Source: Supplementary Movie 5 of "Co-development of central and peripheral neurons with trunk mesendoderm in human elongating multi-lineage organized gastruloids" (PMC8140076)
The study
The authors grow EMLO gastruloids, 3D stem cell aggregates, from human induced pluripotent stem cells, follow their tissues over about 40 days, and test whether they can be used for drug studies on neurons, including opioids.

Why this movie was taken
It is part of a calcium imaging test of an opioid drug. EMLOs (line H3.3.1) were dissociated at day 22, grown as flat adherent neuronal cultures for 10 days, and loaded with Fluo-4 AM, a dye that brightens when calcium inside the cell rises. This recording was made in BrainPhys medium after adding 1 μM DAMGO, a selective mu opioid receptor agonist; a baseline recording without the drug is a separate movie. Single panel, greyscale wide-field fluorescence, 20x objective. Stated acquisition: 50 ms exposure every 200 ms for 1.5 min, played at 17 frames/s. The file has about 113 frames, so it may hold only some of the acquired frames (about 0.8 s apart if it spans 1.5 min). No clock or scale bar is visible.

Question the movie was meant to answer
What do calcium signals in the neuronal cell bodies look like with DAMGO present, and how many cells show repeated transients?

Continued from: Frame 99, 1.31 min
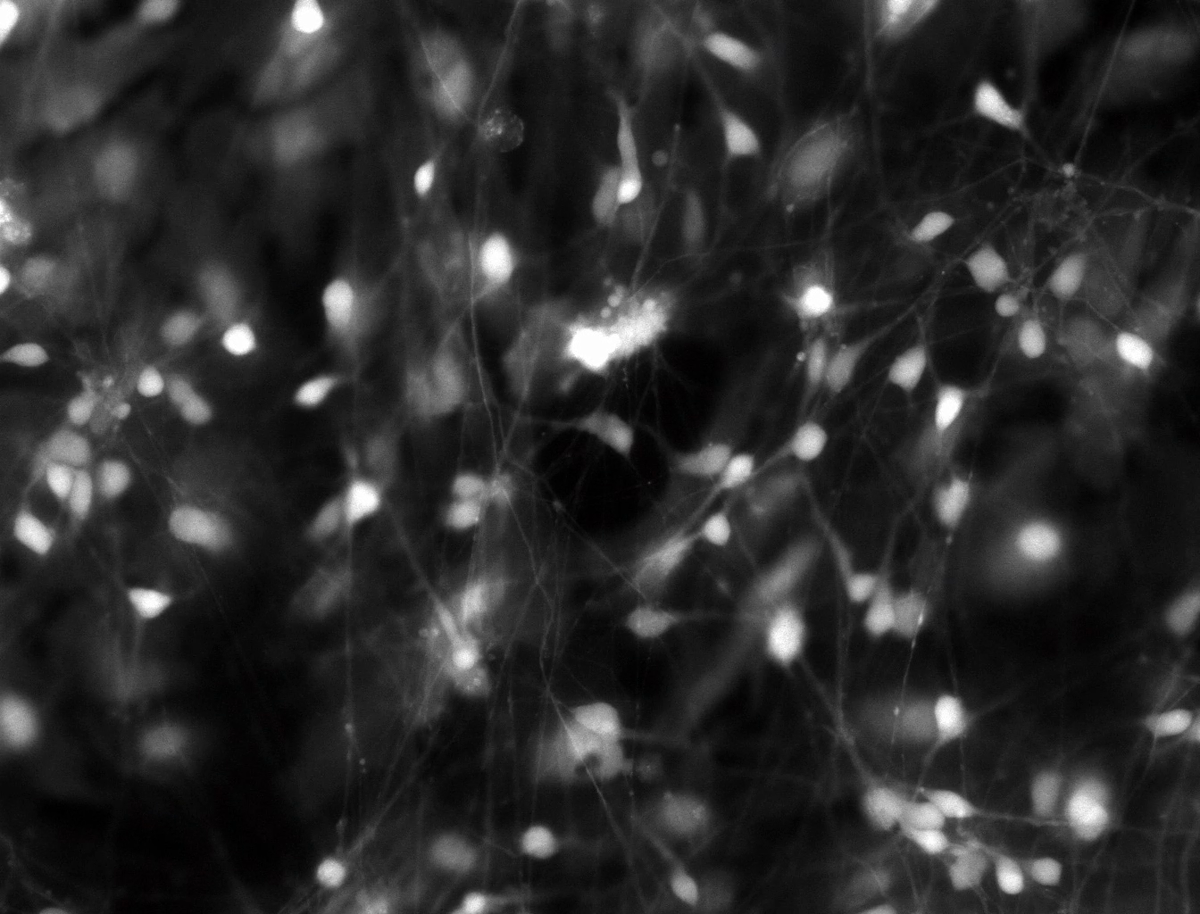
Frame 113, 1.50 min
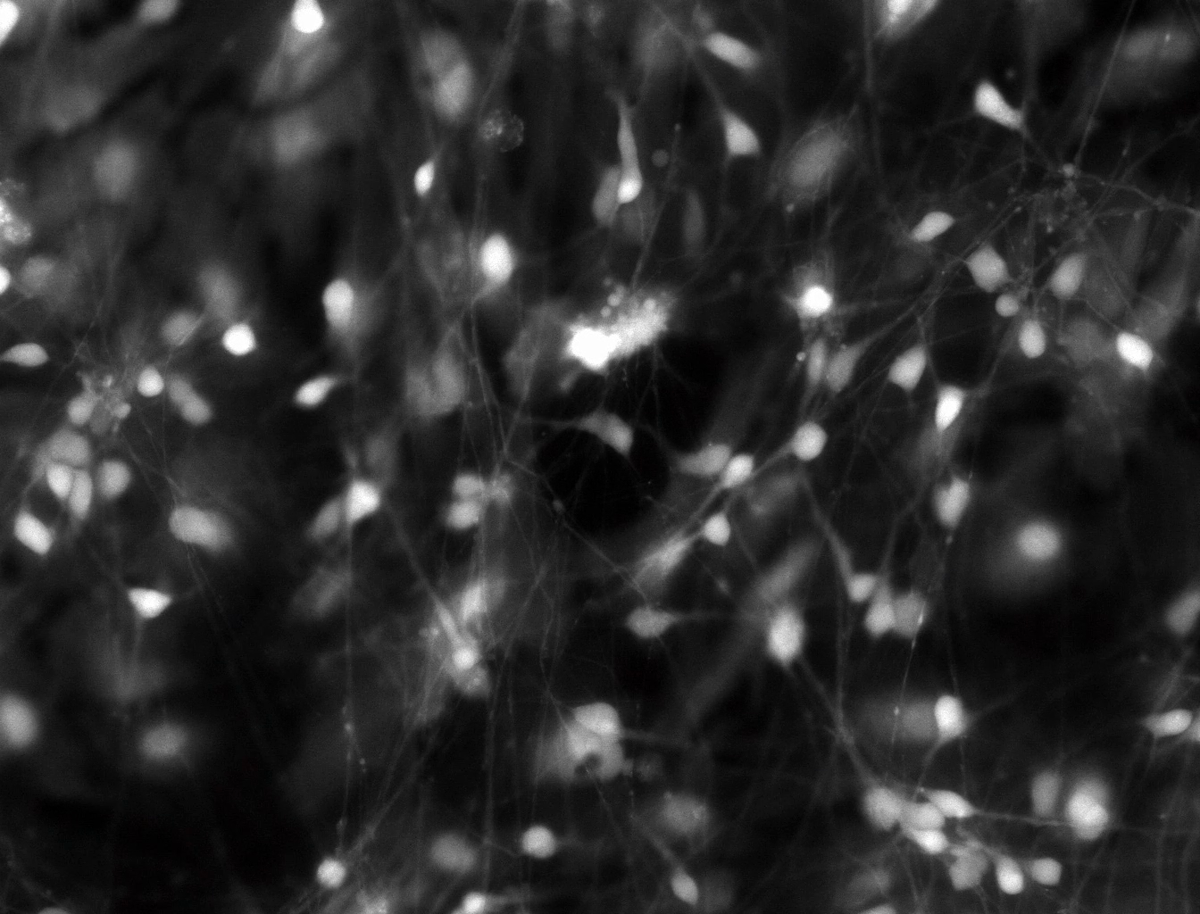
The last seconds bring one quick response in a neurite and slower ones in broad, flattened cells, while most neuronal cell bodies hold their calcium steady. At about 1.34 min, a thin process that comes down from the upper edge, passes the upper-right neuron group and reaches the bright neuron beside it lights up between frames, then fades over several seconds. Spikes along an axon are the likeliest cause, although neither soma clearly changes with it, so its owner is unknown.

Flattened cells at the upper-right edge keep brightening, while those below the bright neuron have levelled off. An oval cell near the upper left rises gradually too. They are probably glia or progenitors releasing calcium from stores, a pathway that DAMGO need not block. The right-hand round cell keeps clearing its calcium, as does the soma beside the elongated cell, and the neurites that were bright at 1.31 min also fade.

The left-central neuron slowly clears its third rise and does not start a fourth. The recording therefore ends with sparse signalling and no network-wide flash, yet with a neuron that has clearly repeated. The upper-edge neuron never visibly recovered, though its saturated signal could hide a partial decay. Whether DAMGO reduced activity depends on comparison with the baseline.

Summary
In these EMLO-derived cultures, firing neurons should admit calcium through voltage-gated channels and then clear it with pumps and exchangers, while non-neuronal cells can release it slowly from stores. DAMGO is known to damp firing and transmitter release, but only in the neurons that carry responsive mu receptors; in rat lateral habenula it hyperpolarized just a subset (PMC4948872). Here most neuronal cell bodies showed no transient, only a slow loss of signal that is probably largely bleaching. The upper-edge neuron rose by 0.13 min and stayed high to the end. The left-central neuron rose three times, from about 0.26, 0.62 and 0.99 min, and processes leading from it brightened each time, so they are probably its axon and branches. The neuron right of centre jumped at 0.51 min with a beaded neurite and stayed bright; two upper-right cells rose within about two seconds of it. Other thin neurites filled rapidly, and two of them did so twice (near 0.6 and 0.84 min; near 1.01 and 1.29 min). A round cell at the right climbed until about 0.75 min, then slowly recovered, which suits store release better than a spike. Flattened cells also brightened, one of them from end to end at about 0.9 to 1.0 min. The network never flashed together.

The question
With DAMGO present, calcium signals in cell bodies are sparse and mostly long-lasting, and few cells repeat. The left-central neuron is the only one with large repeats: three rises of about 20 to 40%, starting about 22 seconds apart. About four others repeat weakly or less certainly: the upper-right neuron, a small cell of the upper-right group, one below the left-hand group and one near the upper edge. The upper-edge neuron and the one right of centre show plateaus instead. Saturation, slow recovery and any omitted frames could hide further events.

In the baseline movie, the same measure (rises of at least 8%) finds repeats in about 40 of 74 bright sites, most of them cell bodies, against about 5 of 80 here. This is the direction expected if DAMGO quiets neurons. It is one field each, the fields look different, and order, bleaching and culture differences are uncontrolled, so it supports an effect without proving one.

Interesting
First, flattened cells beneath the neurons, especially at the upper left and right edge, brighten during the recording, and in places the rise travels: through one cell in about five seconds, and across flattened cells at the right edge over about ten. Debris keeps its sharpness, so focus drift is an unlikely cause. Glia or progenitors may be releasing stored calcium, in response to medium exchange, light or DAMGO itself; in mouse accumbens slices, mu receptor activation raises astrocyte calcium (PMC6628279). I am sure of the brightening but not of its cause. Vehicle controls, glial markers and store depletion with thapsigargin would test it.

Second, neurons under the same drug behave differently: one fires in repeated bouts, while others hold high calcium for tens of seconds. The first may lack mu receptors; the plateaus could be long depolarization or poor clearance in immature or stressed cells. Patch recording during imaging, naloxone, and mu receptor staining afterwards would separate these.

Third, a granular mass beside a bright central cell body brightens by about a quarter by 0.75 min and stays bright, perhaps a blebbing cell losing calcium control; propidium iodide and annexin V would help. An isolated granular body near the upper edge fades smoothly, as other debris does, so bleaching explains it without a biological event.

